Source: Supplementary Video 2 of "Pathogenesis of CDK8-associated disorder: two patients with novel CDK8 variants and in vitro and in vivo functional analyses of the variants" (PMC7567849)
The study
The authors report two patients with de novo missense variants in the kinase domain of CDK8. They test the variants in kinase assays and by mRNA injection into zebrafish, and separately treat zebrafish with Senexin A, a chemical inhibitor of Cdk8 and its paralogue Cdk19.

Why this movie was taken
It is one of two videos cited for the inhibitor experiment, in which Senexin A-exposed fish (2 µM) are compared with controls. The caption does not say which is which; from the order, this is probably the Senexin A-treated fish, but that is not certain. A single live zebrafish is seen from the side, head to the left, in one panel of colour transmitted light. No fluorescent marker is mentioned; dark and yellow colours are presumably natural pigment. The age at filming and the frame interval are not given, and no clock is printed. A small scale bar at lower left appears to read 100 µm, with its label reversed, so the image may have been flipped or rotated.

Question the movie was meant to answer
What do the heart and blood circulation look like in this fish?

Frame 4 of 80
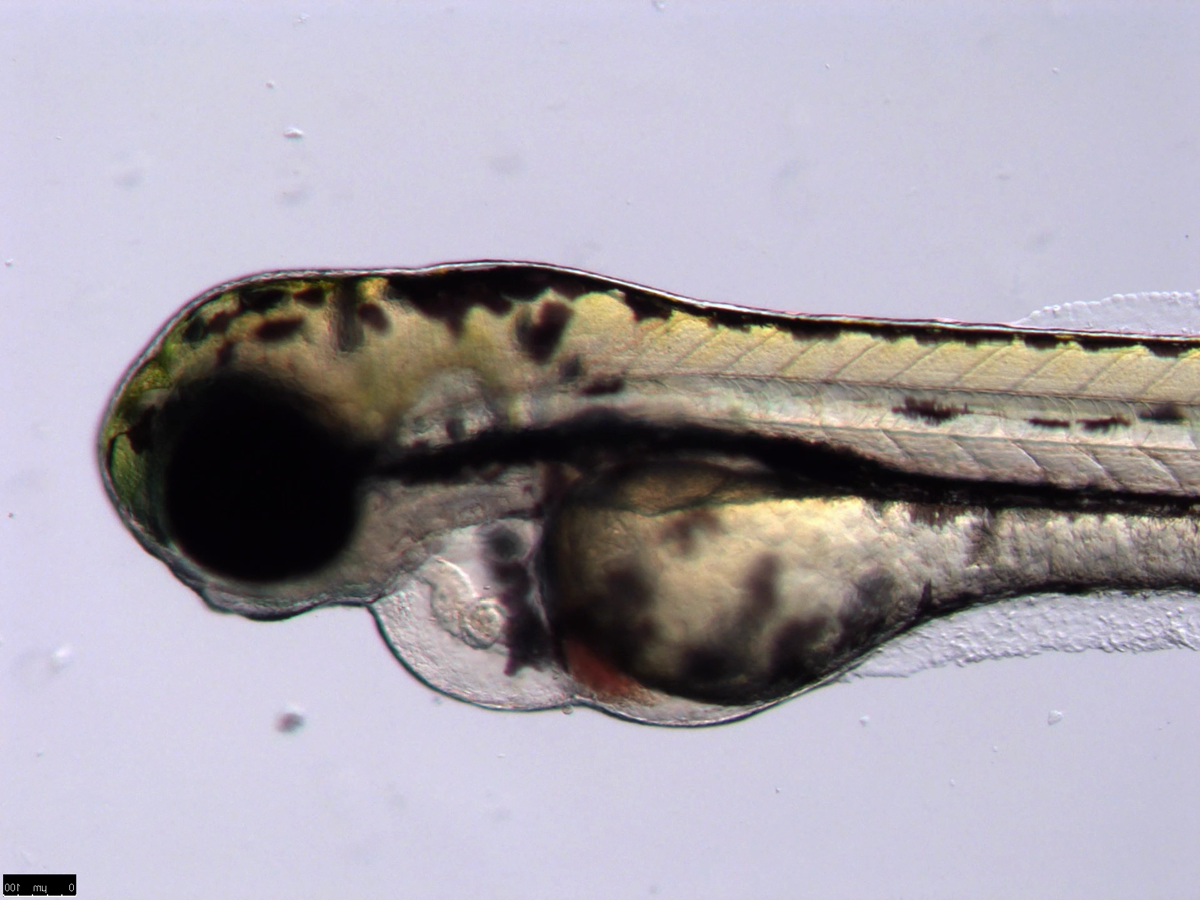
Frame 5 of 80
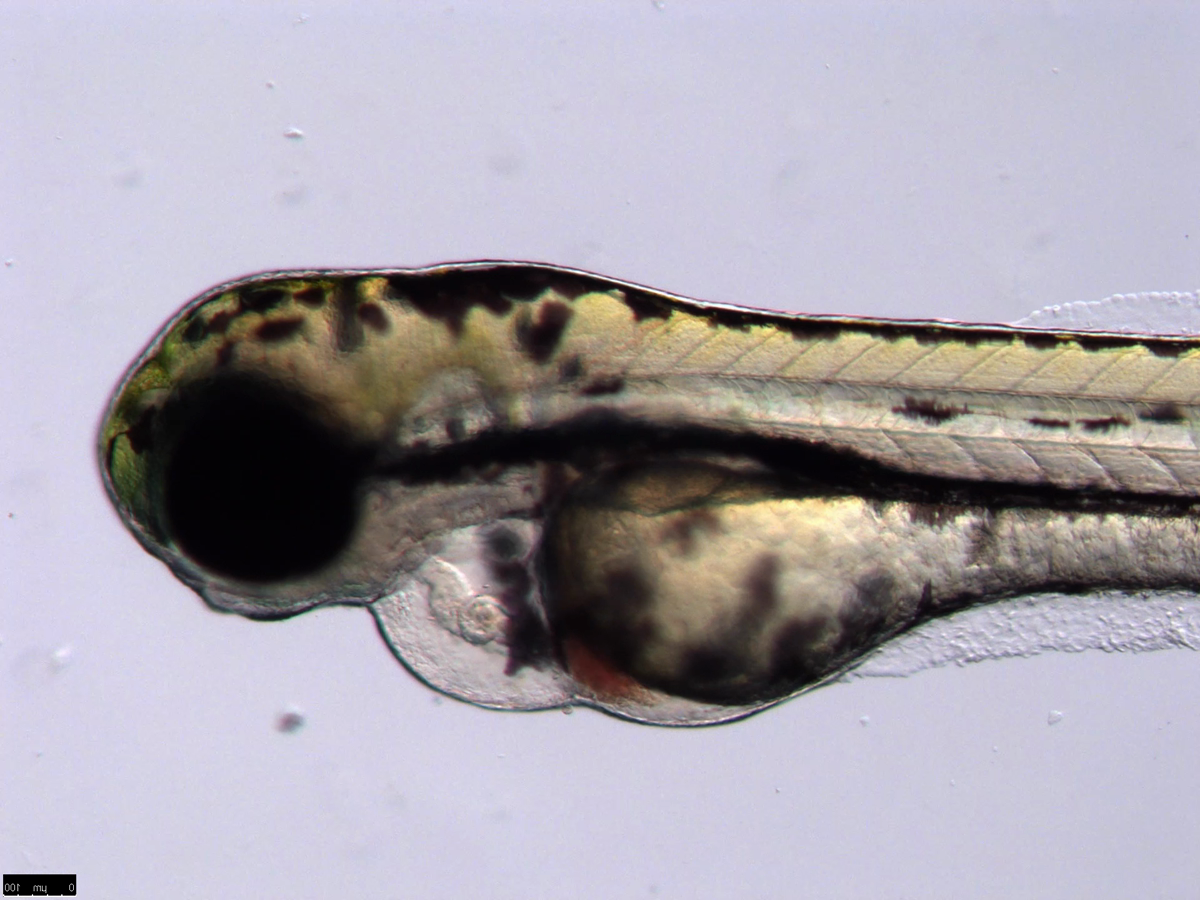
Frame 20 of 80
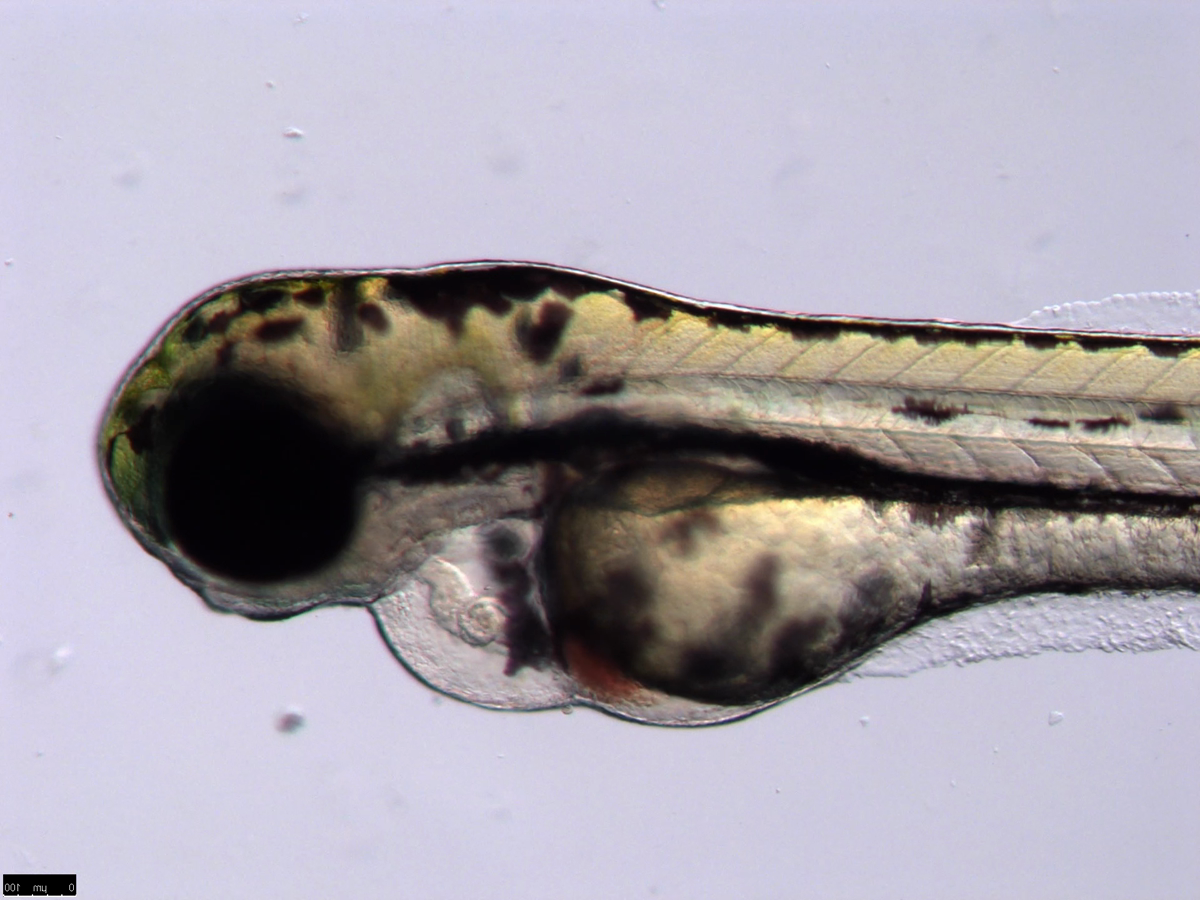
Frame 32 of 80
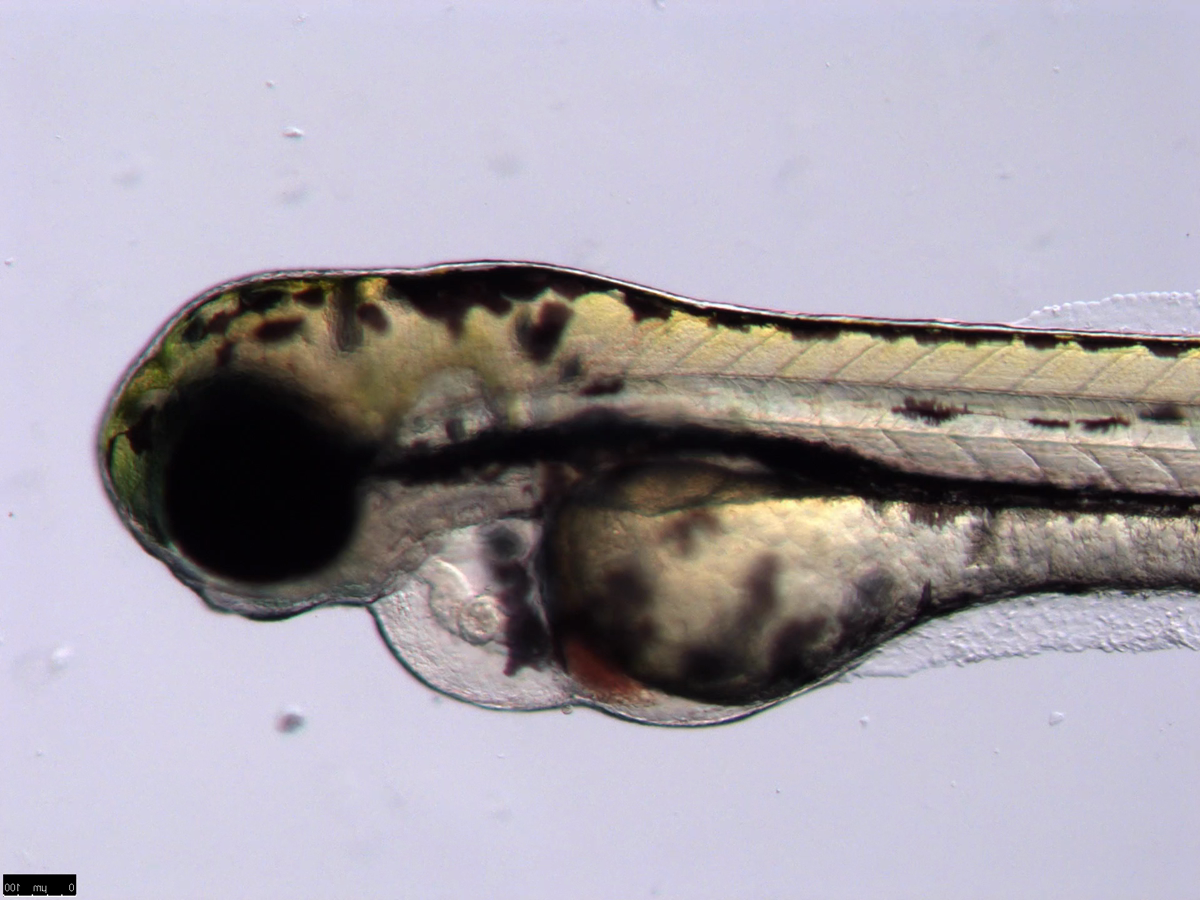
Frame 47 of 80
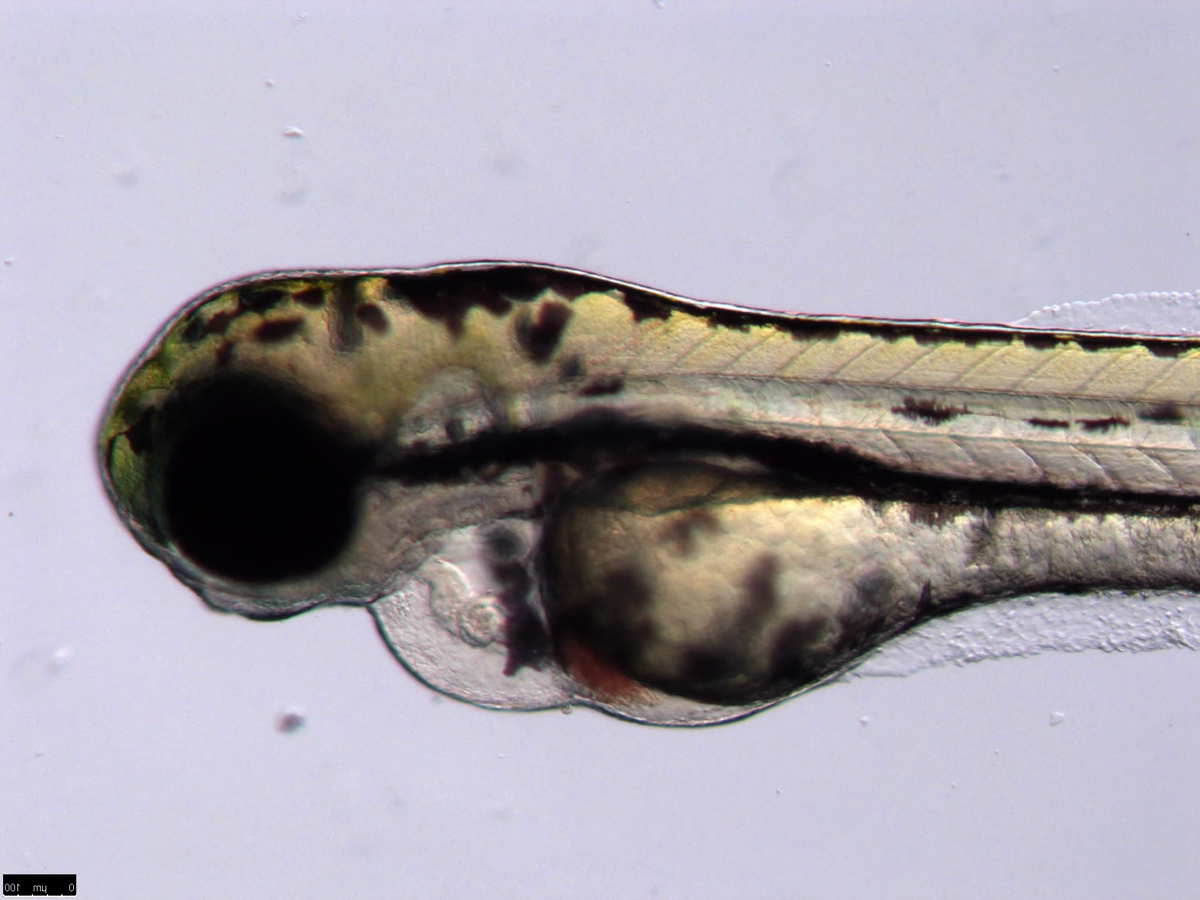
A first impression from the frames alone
Both chambers look nearly empty together for a large part of each beat. The heart is slender and pale in both segments in frames 4-5, 12, 16, 25, 43, 48, 63 and 75, and in one frame of most beats the whole organ is a broad sac. In a normal larval heart the atrium refills while the ventricle ejects, so some blood is nearly always inside (established knowledge). A shared pale phase suggests that filling is delayed, or that few erythrocytes are available at the inflow, rather than weak contraction alone (inference). This would shift the likely fault toward inflow, atrial compliance or preload. Colourless plasma could fill a chamber without showing tint, so outlines matter more than colour.

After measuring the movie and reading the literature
Drugged fish heart stays pale and fills late
In the one inhibitor-treated zebrafish embryo filmed, both heart chambers are pale together for longer in each beat than in the one control, and the visible part of the atrium widens mainly just before it contracts, but the film cannot show how much fluid the chambers hold or why.

What is missing comes first: chamber volume, inflow pressure, red-cell count and a second treated fish cannot be had from these movies. The comparison is one Senexin A-exposed embryo against one control, both labelled 3 dpf.

The heart beats once per 3.9 frames, so the film was sorted by phase. Red blood reaches the atrium, then the ventricle, so the order is not reversed. Both chambers lie below half of their own tint range in 39-45 of 80 treated frames against 19-29 of 80 control frames; 15-19 of 20 treated beats have at least two such frames, against 2-10 of 19. Ventricular tint swing is 3-4 times smaller in the treated fish. In the control the ventricle also pales, but the atrium is then plainly red. So the shared pale phase is real.

'Nearly empty' is too strong. Only 5 of the reader's 9 frames have both chambers below a third of range, and the atrium keeps two thirds of its peak tint over pericardium in the pale phase. With the stricter cut, shared pale fractions from smoothed curves overlap between fish.

Does filling come late? On 6 of 6 treated lines, little of the visible atrial widening after phase 0.50 has occurred by 0.73; on 6 of 6 control lines half or more has. The lines are not independent, and the control lines track one edge rather than height. Against it, atrial tint half-fill overlaps between fish, a second treated axis is irregular, and part of the atrium is hidden. Late filling is thus suggested, not shown.

The cause is untested. A swollen pericardium and a red pool on the yolk fit low red-cell delivery to a failing heart, but pool tint is not clearly beat-locked, trunk flow persists, and plasma filling would also give pale chambers. Weak contraction alone fits less well, since the ventricle clears.

The paper states abnormal heart shape, beating and circulation. Fig. 4c shows the pale heart and red patch and appears to be this same fish, so adds no replicate; Fig. 3 is a different experiment. The nearest opened study, on beta-lapachone, already describes stretched, oedematous hearts with few or no red cells. Only the timing detail is left as new. On-target action is doubtful ground, since CDK8/19 inhibitors differ in zebrafish toxicity.

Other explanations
These can co-occur, so the odds do not sum to one.
1. Hidden atrium refills normally behind the pigment (about 35%). For: it disappears behind pigment at x about 505-515 px. Against: the control is also partly masked, yet its visible atrium reddens and widens early. Not testable in 2D.
2. Few red cells with normal filling time, chambers holding plasma (about 40%). For: ventricle widens before tint enters; tint timing overlaps control; residual atrial tint. Against: late visible widening, 6 of 6 lines.
3. Weak contraction alone (about 15%). For: ventricular minor width changes only about 14% (41 to 48 px). Against: ventricle clears to a flat pale floor by 0.38.
4. Backflow (about 10%). No readable red pulse along the inflow lines, but pigment makes that a weak test.
5. Sampling or compression artefact (under 5% for the pallor; about 15% for the late widening, which rests on edge tracking).

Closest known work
Nearest: PMC3197495 (opened, passages). Beta-lapachone zebrafish embryos have linearly arranged chambers, pericardial oedema, reduced fractional shortening and few or no circulating red cells; hearts with few or no red cells are imaged at end-diastole and end-systole. Differs: other drug, red-cell death, slow irregular beat; no shared pale phase in the passages read. Left as new: only the within-beat timing of pallor and late visible atrial widening, in one fish.
PMC6429282 (opened, passages): PCB126 lowers cardiac output with unaltered heart rate at 3 dpf and reduces red cells in the caudal vessel; warns of reflux and that the atrium is usually out of focus.
PMC4164227 (opened, passages): review; TCDD and valproate give unlooped, elongated hearts with oedema; TCDD reduces flow and red cells.
PMC6912361 (opened, passages): of five CDK8/19 inhibitors only MSC2530818 was strikingly toxic in zebrafish; Senexin B at 4 uM was among those tested. On-target cause here is untested.
PMC10060984 (opened, passages): raised preload increases atrial stroke area at 48 hpf.
PMC7566475 (opened, passages): berberine, stretched hearts. PMC9231182 (opened, few passages): oedema and slower blood flow. PMC6451695 (not opened): first CDK8 patients.

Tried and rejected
Raw frame order as a time course: only about 4 samples per beat. Pool tint against phase: no clear signal; 'static pool' is dropped as a claim. Inflow-line kymograph: no readable pulse. Frame-by-frame edge tracking jumps between rims; replaced by phase-smoothed tracking on several lines. Second atrial axis: equivocal. Atrial tint half-fill as a delay test: no difference. Slow beat: 0.256 vs 0.235 cycles/frame, not slower if frame rates match. My first draft's 'tint 3-6 times smaller' is corrected: 3-4 times in the ventricle; whole-heart ratio is box-dependent.

